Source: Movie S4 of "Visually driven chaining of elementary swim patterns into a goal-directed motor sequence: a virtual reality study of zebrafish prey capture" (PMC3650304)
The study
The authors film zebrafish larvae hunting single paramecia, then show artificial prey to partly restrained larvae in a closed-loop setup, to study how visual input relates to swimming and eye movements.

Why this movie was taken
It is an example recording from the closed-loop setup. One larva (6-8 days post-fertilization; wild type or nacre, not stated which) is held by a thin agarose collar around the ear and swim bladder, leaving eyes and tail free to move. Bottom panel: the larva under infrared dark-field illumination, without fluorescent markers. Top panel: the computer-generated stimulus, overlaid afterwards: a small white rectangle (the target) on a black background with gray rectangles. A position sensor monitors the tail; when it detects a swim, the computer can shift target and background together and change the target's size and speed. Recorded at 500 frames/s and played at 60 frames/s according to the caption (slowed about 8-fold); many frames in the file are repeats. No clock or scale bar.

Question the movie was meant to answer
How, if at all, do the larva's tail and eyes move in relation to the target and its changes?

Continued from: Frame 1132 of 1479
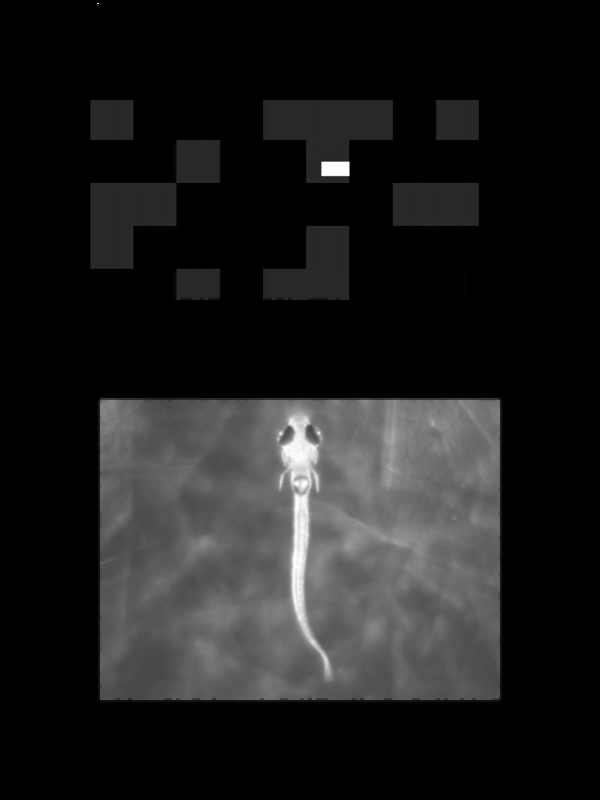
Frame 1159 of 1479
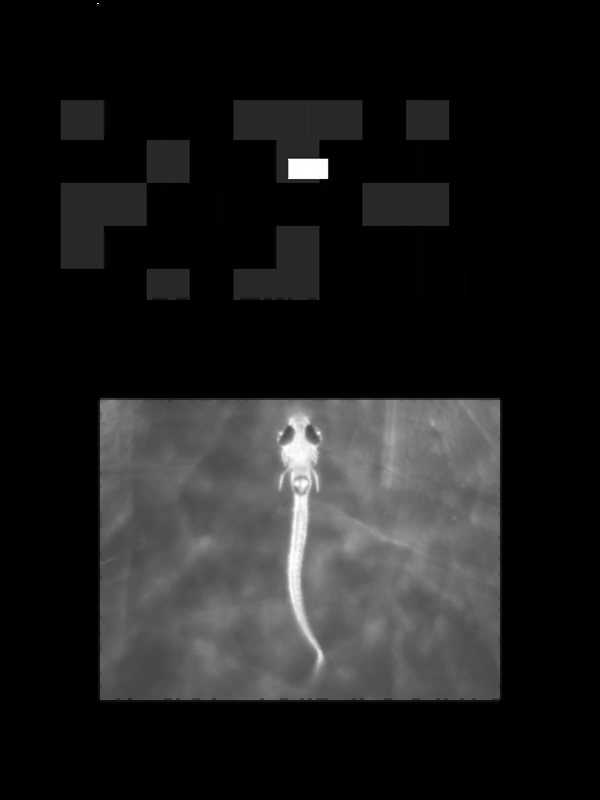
The larva carries its fourth bout through two right-hooked beats toward a target only modestly to its right, and starts a third. The tip curls right, flicks left as the hook opens, and the tail re-forms its S before hooking right again. The cycle repeats about every 26-28 ms, if the slowdown holds, matching the earlier rhythm and probably reflecting the same spinal circuit under right-biased descending drive. The tip crosses well left of the body axis between hooks, so passive recoil or some left myotome activity could be adding an undulatory, propulsive component to the turn; this view cannot separate them.

Both eyes stay inward, without a new step for this bout.

The loop is silent through the first hook and its opening, then shifts target and background left and enlarges the target once, simulating a right turn and approach. The target barely moves relative to the background, so simulated turning accounts for most of its move to almost straight ahead.

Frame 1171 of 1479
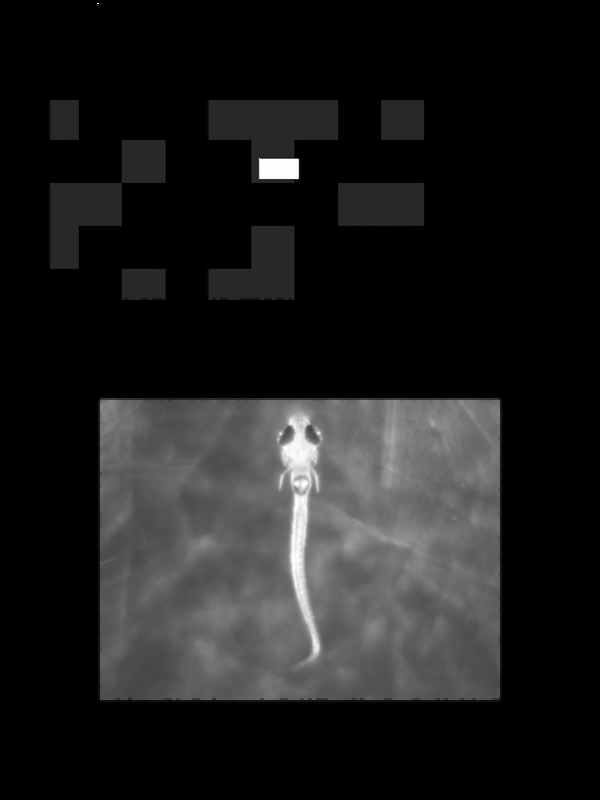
The larva completes the third right hook of its fourth bout and swings into a probable fourth beat, while the target passes from almost straight ahead to left of the midline. Once the hook opens, the caudal third swings left of the body axis. A left-concave bend then travels from mid-tail to the tip, leaving the tip curled sharply left as the tail in front moves right again. That bend begins well ahead of the flexible tip, so my earlier emphasis on passive tip lag now looks too strong. Left myotomes probably contract in alternation, with the right side favoured because the rightward excursion is still larger, though recoil may help.

The cycle lasts about 24 ms, if the slowdown holds, too short for the crossing itself to have prompted the left bend. Both eyes stay inward.

The loop steadily shifts the scene left, still simulating a right turn without further approach. The target gains only slightly on the background, so simulated turning accounts for most of the overshoot, as in earlier bouts.

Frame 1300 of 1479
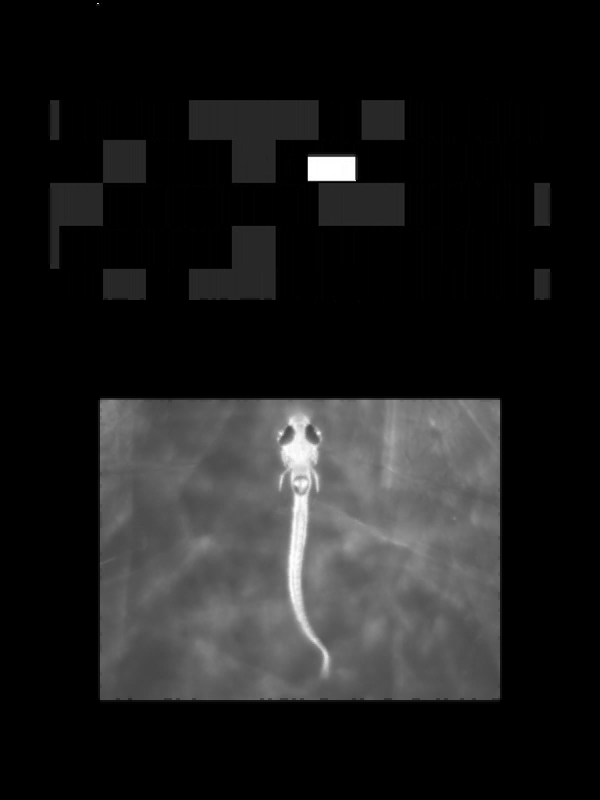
The larva ends its fourth bout, pauses, then launches a fifth, again to the right after its target has crossed to that side. Two more right hooks follow about 30 ms apart, if the slowdown holds, the second weaker, so right-biased beating continued past centring. The tail then lies almost straight with a slight right lean for roughly 140 ms, so the spinal rhythm has probably shut off.

The simulated turn stops during the first of these hooks, leaving the target as far left of straight ahead as after earlier bouts. During the pause the background is fixed and the target drifts right through straight ahead. About 70 ms after that crossing the caudal tail bends faintly, sweeps right into a full hook, opens with its caudal third left of the body axis, and becomes an S as it sweeps right again with the tip trailing. Right myotomes are probably contracting under a fresh tectal-to-hindbrain command, now beginning a second beat. Both eyes stay inward throughout.

The loop has just shifted the background slightly left and enlarged the target, simulating a right turn and approach. As in earlier bouts, this comes only as the first hook opens.

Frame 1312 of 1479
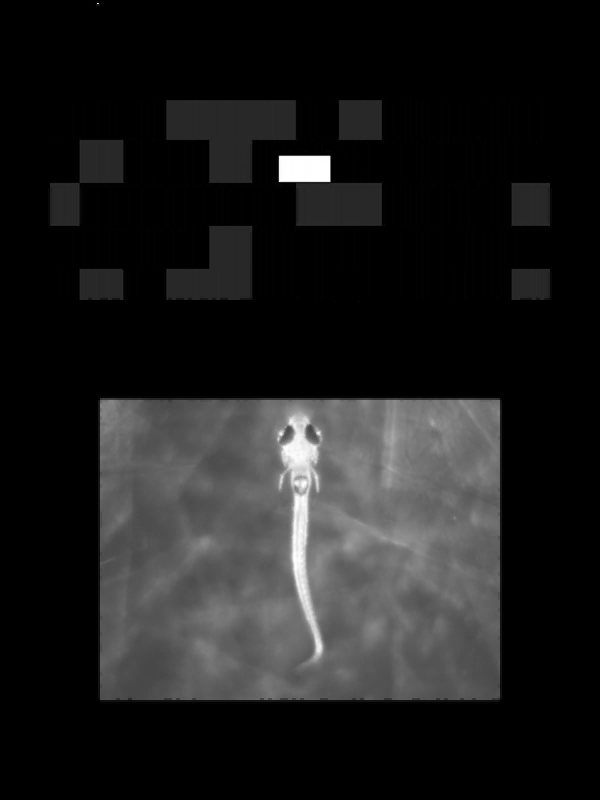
The larva completes about one full cycle of its fifth bout, again biased to the right and with a smaller leftward swing between right strokes. The S tightens into a sharp right hook within about 6 ms, if the slowdown holds. The mid-tail then swings right while the caudal third crosses left of the body axis. That left-concave bend moves to the tip, leaving it curled left as the caudal tail sweeps right again by about 24 ms.

The bend's passage and the left excursion, roughly two-thirds of the right one, resemble the fourth bout, so the spinal circuit is probably alternating left and right myotomes under right-biased descending drive; recoil and water forces could still contribute. Both eyes stay inward without a new step.

The loop enlarges the target once more as the hook forms, then only shifts the scene left, simulating a continuing right turn. The target gains slightly on the background, so simulated turning accounts for most of its arrival almost straight ahead.

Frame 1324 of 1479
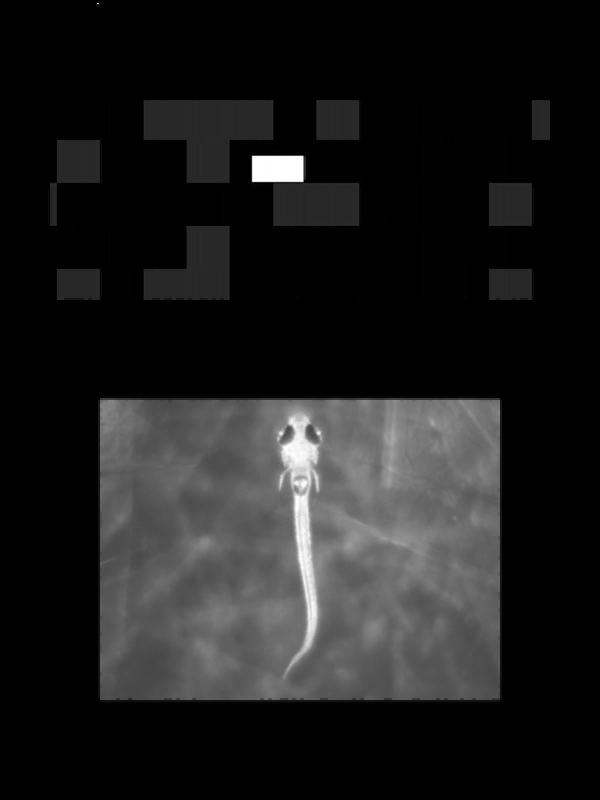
The larva keeps its fifth bout going through a third clear right hook and into another leftward swing, while the target crosses from almost straight ahead to the left. The caudal tail sweeps right and the right bend travels to the tip, forming the hook about 12 ms into the interval if the slowdown holds. The hook then opens as the mid-tail moves right, and the caudal third swings left of the body axis. The hooks come roughly 30 ms apart, close to earlier beats, and the left excursion is again smaller. Left and right myotomes are probably still alternating under right-biased descending drive.

A left swing of similar size followed each earlier hook of this bout, before the crossing, so this one is probably part of the beat cycle rather than a correction toward the target. Both eyes stay inward.

The loop shifts the scene left without enlarging the target, simulating more right turn but no approach. The target gains only slightly on the background, so this overshoot, as in the fourth bout, comes mostly from simulated turning.

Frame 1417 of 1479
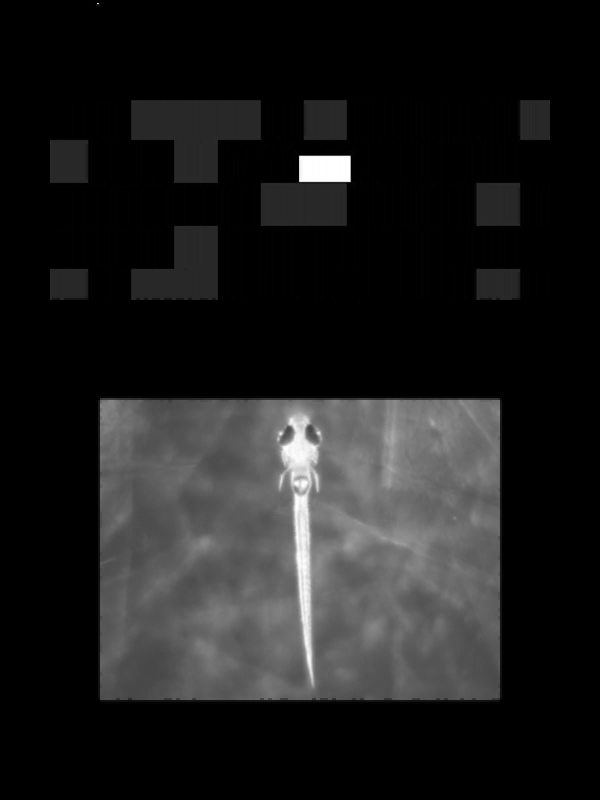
The larva ends its fifth bout and enters another pause. It first makes two more right hooks, about 30 ms apart if the slowdown holds, that curl as sharply as those before, each followed by a left swing. Only the last beat is clearly weak, and by about 95 ms the tail is almost straight with a slight right lean. The bout thus keeps nearly full strength until its last cycle and then stops quickly, probably as right-biased descending drive to the spinal rhythm ends, although water and tissue damping would also shrink the last swing.

The loop stops shifting the background as the first of these strong hooks forms, so its silence does not mean that the beats were too weak to detect. The target again halts at about the same distance left of straight ahead, which fits a programmed endpoint.

The target, at unchanged size, then drifts steadily right, crossing straight ahead only after the tail has straightened. While it lay to the left, no leftward correction appeared. About 55 ms after crossing there is no clear new turn, but the preceding bout began at a similar delay, so one may still follow. Both eyes stay inward without tracking, fitting sustained hunting.

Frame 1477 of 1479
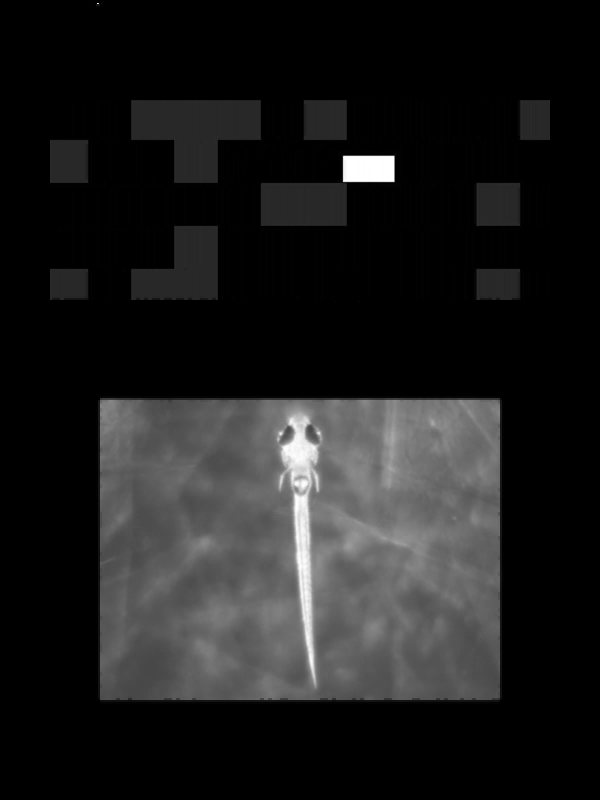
The larva stays in the pause after its fifth bout, and the movie all but ends before any sixth turn appears. Through about 120 ms, if the slowdown holds, its tail remains nearly straight. The right lean at the tip deepens very slightly and then holds, with no S-shape or hook, so this could be a small change in muscle tone or passive settling rather than a command. The fixed background agrees that the loop registers no swim.

The target, at unchanged size, drifts steadily farther right, and about 175 ms after crossing straight ahead it has evoked no clear turn. The four earlier rightward bouts began roughly 630, 190, 130 and 70 ms after crossing, so this wait lies within their range. The target is, however, already farther right than when the last three bouts began, so neither time since crossing nor position alone sets the moment of a turn. In other work, larvae start motion-driven swimming after long delays, which a stochastic process can explain [PMC4436576]. The tectal and hindbrain circuits here may likewise need more evidence or recovery time, or the drive to turn may be waning.

Both eyes stay inward without tracking the target, so convergence probably still marks a hunting state, and the missing bout does not show that the hunt has ended.

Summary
The larva acts as an intermittent hunter. The retina and opposite tectum probably locate the target, hindbrain commands bias a rhythmic spinal circuit, and myotomes bend the tail in tailward-travelling waves. Times assume the stated slowdown (about 2 ms per frame).

At rest at first, the larva begins at about 0.17 s to bend left toward a left-sided target. It makes six left hooks, first about 40 ms and then 30 ms apart, shrinking over some 215 ms, while the eyes shift briefly left. The computer returns a simulated left turn. After roughly 0.85 s of rest, in which the target drifts to the right, the larva makes four right-biased bouts, beginning near 1.25, 1.8, 2.25 and 2.6 s. With the first of these the left eye rotates nasally by almost 20° and the right eye dips outward and returns; both then stay converged. After every bout, left or right, the loop returns the target to nearly the same place just left of straight ahead, and early in every bout it enlarges the target, simulating approach; between bouts the target drifts right again. By the end its width has grown about sixfold. The tail is still at 2.95 s, with no sixth bout.

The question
Partly. In this larva the tail follows the target's side: it bends left for a left target (frames 88-196) and right after each of four rightward crossings (625-709, 895-1000, 1126-1204, 1279-1369). The turns are discrete and follow the crossings by about 70 to 630 ms; the crossing before frame 1477 evokes none by the end. The eyes make a small leftward shift with the first bout and converge strongly with the second, starting just before the tail moves (622). They then stay converged without tracking the target through pauses (895, 1417). Feedback starts some 35-50 ms into each bout, so it does not trigger it, and no correction to it within a bout is evident. One larva, without controls and with size, position and speed changing together, cannot show which target feature drives these movements.

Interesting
1. The tail beat becomes less one-sided as the target starts nearer the midline. The largest caudal sweep is about 55° in the first two bouts, whose targets lay farthest to the side, and about 35° in the last three. Opposite swings grow from weak to roughly half of the main stroke or more (925, 1168, 1309). Prey azimuth scales turns in free larvae [PMC6930116], so this could be a graded shift from orienting to approach. Sure of the shape change, less of its cause, since size and speed change too. Holding size fixed while varying azimuth, with bilateral motor nerve recordings, would test it.

2. Hunting may begin only with the second bout. The first brings mainly a leftward gaze shift, with a small lasting nasal turn of the right eye; the second raises the summed inward tilt by about 17°, close to the 19° of convergent saccades in other tethered larvae [PMC4386024]. The right eye's outward dip fits a biphasic convergent saccade [PMC7618497]. The first turn could then be an exploratory reorientation, or a hunt begun with partial convergence. Sure of the eye movements, unsure of the state. Eye tracking across many trials, with the first target's side randomized, would test it.

3. The tail outlasts its feedback, beating for about 55 to 130 ms after the scene stops, often at full strength. Because the target ends at one place each time, the overshoot past centre probably comes from the program rather than from the larva turning too far. In other work, feedback changes a bout only after about 220 ms [PMC8602262], slightly longer than these bouts of about 155-215 ms, so each may run to its end uncorrected. Delaying, cancelling or rescaling feedback within bouts should then leave the current bout's length unchanged.

